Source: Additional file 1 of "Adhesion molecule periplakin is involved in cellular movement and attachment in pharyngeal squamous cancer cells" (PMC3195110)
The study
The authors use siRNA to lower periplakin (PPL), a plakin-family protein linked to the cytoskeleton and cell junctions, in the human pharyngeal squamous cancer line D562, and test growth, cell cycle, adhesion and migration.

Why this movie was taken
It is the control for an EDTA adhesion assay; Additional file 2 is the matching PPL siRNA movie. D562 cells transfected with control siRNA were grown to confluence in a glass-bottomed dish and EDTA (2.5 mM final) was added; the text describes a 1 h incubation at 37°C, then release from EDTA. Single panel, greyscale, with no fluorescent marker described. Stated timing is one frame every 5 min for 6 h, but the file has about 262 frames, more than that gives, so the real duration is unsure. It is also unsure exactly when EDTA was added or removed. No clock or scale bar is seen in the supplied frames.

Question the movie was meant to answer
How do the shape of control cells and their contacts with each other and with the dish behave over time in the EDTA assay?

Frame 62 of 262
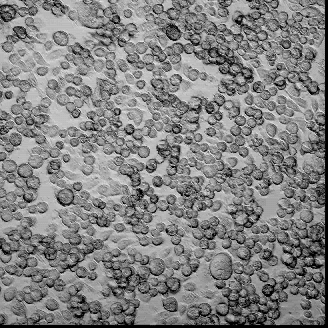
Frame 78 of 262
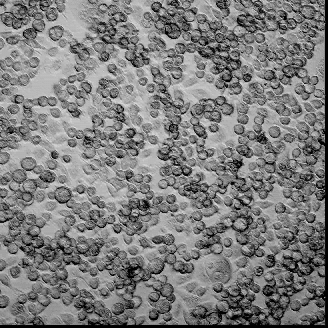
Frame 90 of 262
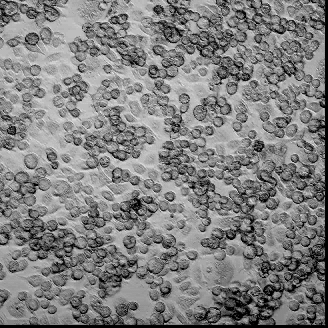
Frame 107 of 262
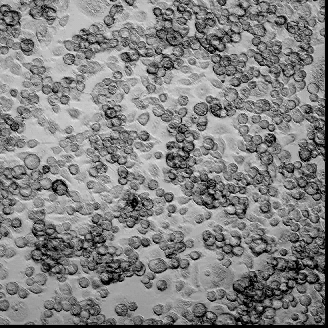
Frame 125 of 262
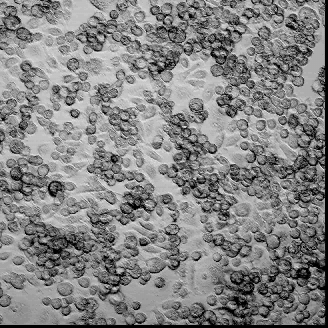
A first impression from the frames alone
Matrix grip returns without epithelial repair, possibly because magnesium suffices for integrins while calcium stays too low for cadherins. Seen: cells flatten from about frame 44 and later crawl as angular or spindle-shaped cells, yet no continuous sheet forms by frame 262. No medium exchange is visible near the onset. Known: EDTA binds calcium more tightly than magnesium, integrins can work with magnesium, and cadherins need calcium. Inference: if EDTA remained, or was only diluted, residual magnesium could allow spreading while junctions stayed off. The long separation of the two recoveries would then be ionic rather than an intrinsic lag. Slow junction rebuilding or a switch to a migratory state could look the same.

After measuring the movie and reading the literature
Cells re-flatten after EDTA without a sheet
After EDTA balls up a layer of throat-cancer cells, some flatten and crawl again but do not rebuild the layer by the end of the film; nothing in the films measures calcium, magnesium or cell junctions, so the idea that magnesium returned without calcium stays untested.

The ionic claim needs measured free calcium and magnesium, EGTA or single-ion add-back, and junction staining. None exists here and none can be run on these files, so the cause is untested.

What is seen: EDTA rounds the cells until about frame 40. Of the 16 largest bare holes at that time, 12 clearly hold flat cells by frame 100, 7 of them by frame 48; 4 are unclear or overrun by round cells. At least two holes had spread or elongated cells by frames 36-40, so the start is staggered. In 12 of 12 later window views there are round-cell clumps, and in 0 of 12 a continuous layer. These counts are by eye, in one dish.

The description "no repair" needs narrowing. Flat cells do meet in patches, and clumping rises before and during spreading. Clumps do not prove that cadherins work, but they weaken the idea that cells simply cannot stick to each other.

The other films cut both ways. The PPL siRNA dish given EDTA mostly stays round, but it lacks periplakin. Control cells with no EDTA stated also show spindle shapes and clumps. Against my first reading that this is just how D562 behaves, PPL siRNA cells with no EDTA stated form a coherent island, and control wounds are about 20% open or less by 24 h (Fig. 4B). D562 cells can therefore build sheets; this EDTA dish did not.

No washout is visible, though a gentle one could hide between frames. Calculation puts 2.5 mM EDTA close to the assumed calcium plus magnesium in the medium, so free ions range from micromolar to hundreds of micromolar with small errors. Lasting chelation is possible. But unchanged EDTA means the same ions while cells were still rounding, so it does not explain the delayed start.

The paper reports return of matrix adhesion. Its 6 h panel shows clumps and gaps without comment. The nearest opened precedent plates MDCK cells in 5 uM calcium so that they attach without cadherin junctions; magnesium strengthening fibroblast adhesion is also known.

My reading is incomplete recovery of a crowded culture, about 50%: too few cells return to the glass, for reasons not separated here. The magnesium-without-calcium split is about 13%. It is neither shown nor excluded, and its principle is not new.

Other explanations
1. Magnesium suffices for integrins, calcium too low for cadherins (about 13%). The needed tests (free Ca and Mg; EGTA; single-ion add-back; E-cadherin stain) cannot be run on these files. FOR: no visible exchange; D562 sheets form without EDTA; by my calculation with assumed medium totals of about 2.4 mM Ca+Mg, 2.5 mM EDTA leaves about 0.2 uM Ca and 7 uM Mg, and 2.0 mM leaves 18 and 383 uM. AGAINST: the numbers swing with small errors; unchanged EDTA means the same ions while cells rounded for about 40 frames, so onset needs another cause; EDTA 1 mM would restore about 0.6 mM Ca too; cells clump and touch, though clumping is not proof of cadherins; S2 hardly spreads under nominally the same treatment, but it lacks PPL.
2. Injury or death from long EDTA or imaging (about 15%, overlaps with the best explanation). FOR: pale swollen blebs and balls late. AGAINST: no marker; flat cells persist.
3. Slow junction rebuilding after calcium returns (about 14%). FOR: no sheet at the end. AGAINST: MDCK E-cadherin reaches contacts within about 30 min, another line.
4. Migratory or EMT-like switch (about 8%). FOR: spindle cells. AGAINST: such shapes also occur in S3 and S4 with no EDTA stated.

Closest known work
Nearest opened: PMC3055898 (passages). MDCK cells adhered for 3 h in 5 uM calcium medium to block calcium-dependent cell-cell adhesion; raising calcium to 1.8 mM put E-cadherin at contacts by 30 min. Same split of substrate and cell-cell adhesion, used as a method; different cells, no EDTA release.
PMC4094514 (opened): 0.5 mM Mg raised fibroblast adhesion strength 6-fold, 1 mM Ca 2-fold; Ca above 1 uM lowered it with Mg present. Integrin half only; already-spread cells under shear.
PMC3195110 (opened): the same movie; reports return of matrix adhesion, not the missing sheet or an ionic cause.
PMC2025499 and PMC10165398: titles and abstract openings only.
Left as new: only the descriptive note that this control dish, in this one movie, regains flat cells without a layer.

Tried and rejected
Low-texture classifier for bare versus flat: bare boxes scored higher (median about 0.10) than flat boxes (0.05-0.07), rejected. Medium-exchange search: none found in the main movie after frame 3; S2 dips at frames 1, 233, 234 and 274 only. Fig. 3B field match by eye: failed. Chelation arithmetic: too sensitive to decide. "D562 cells simply do not form sheets": my first reading, withdrawn after S4 and the wound data. Searches for a direct EDTA-release, magnesium-only precedent: none found.

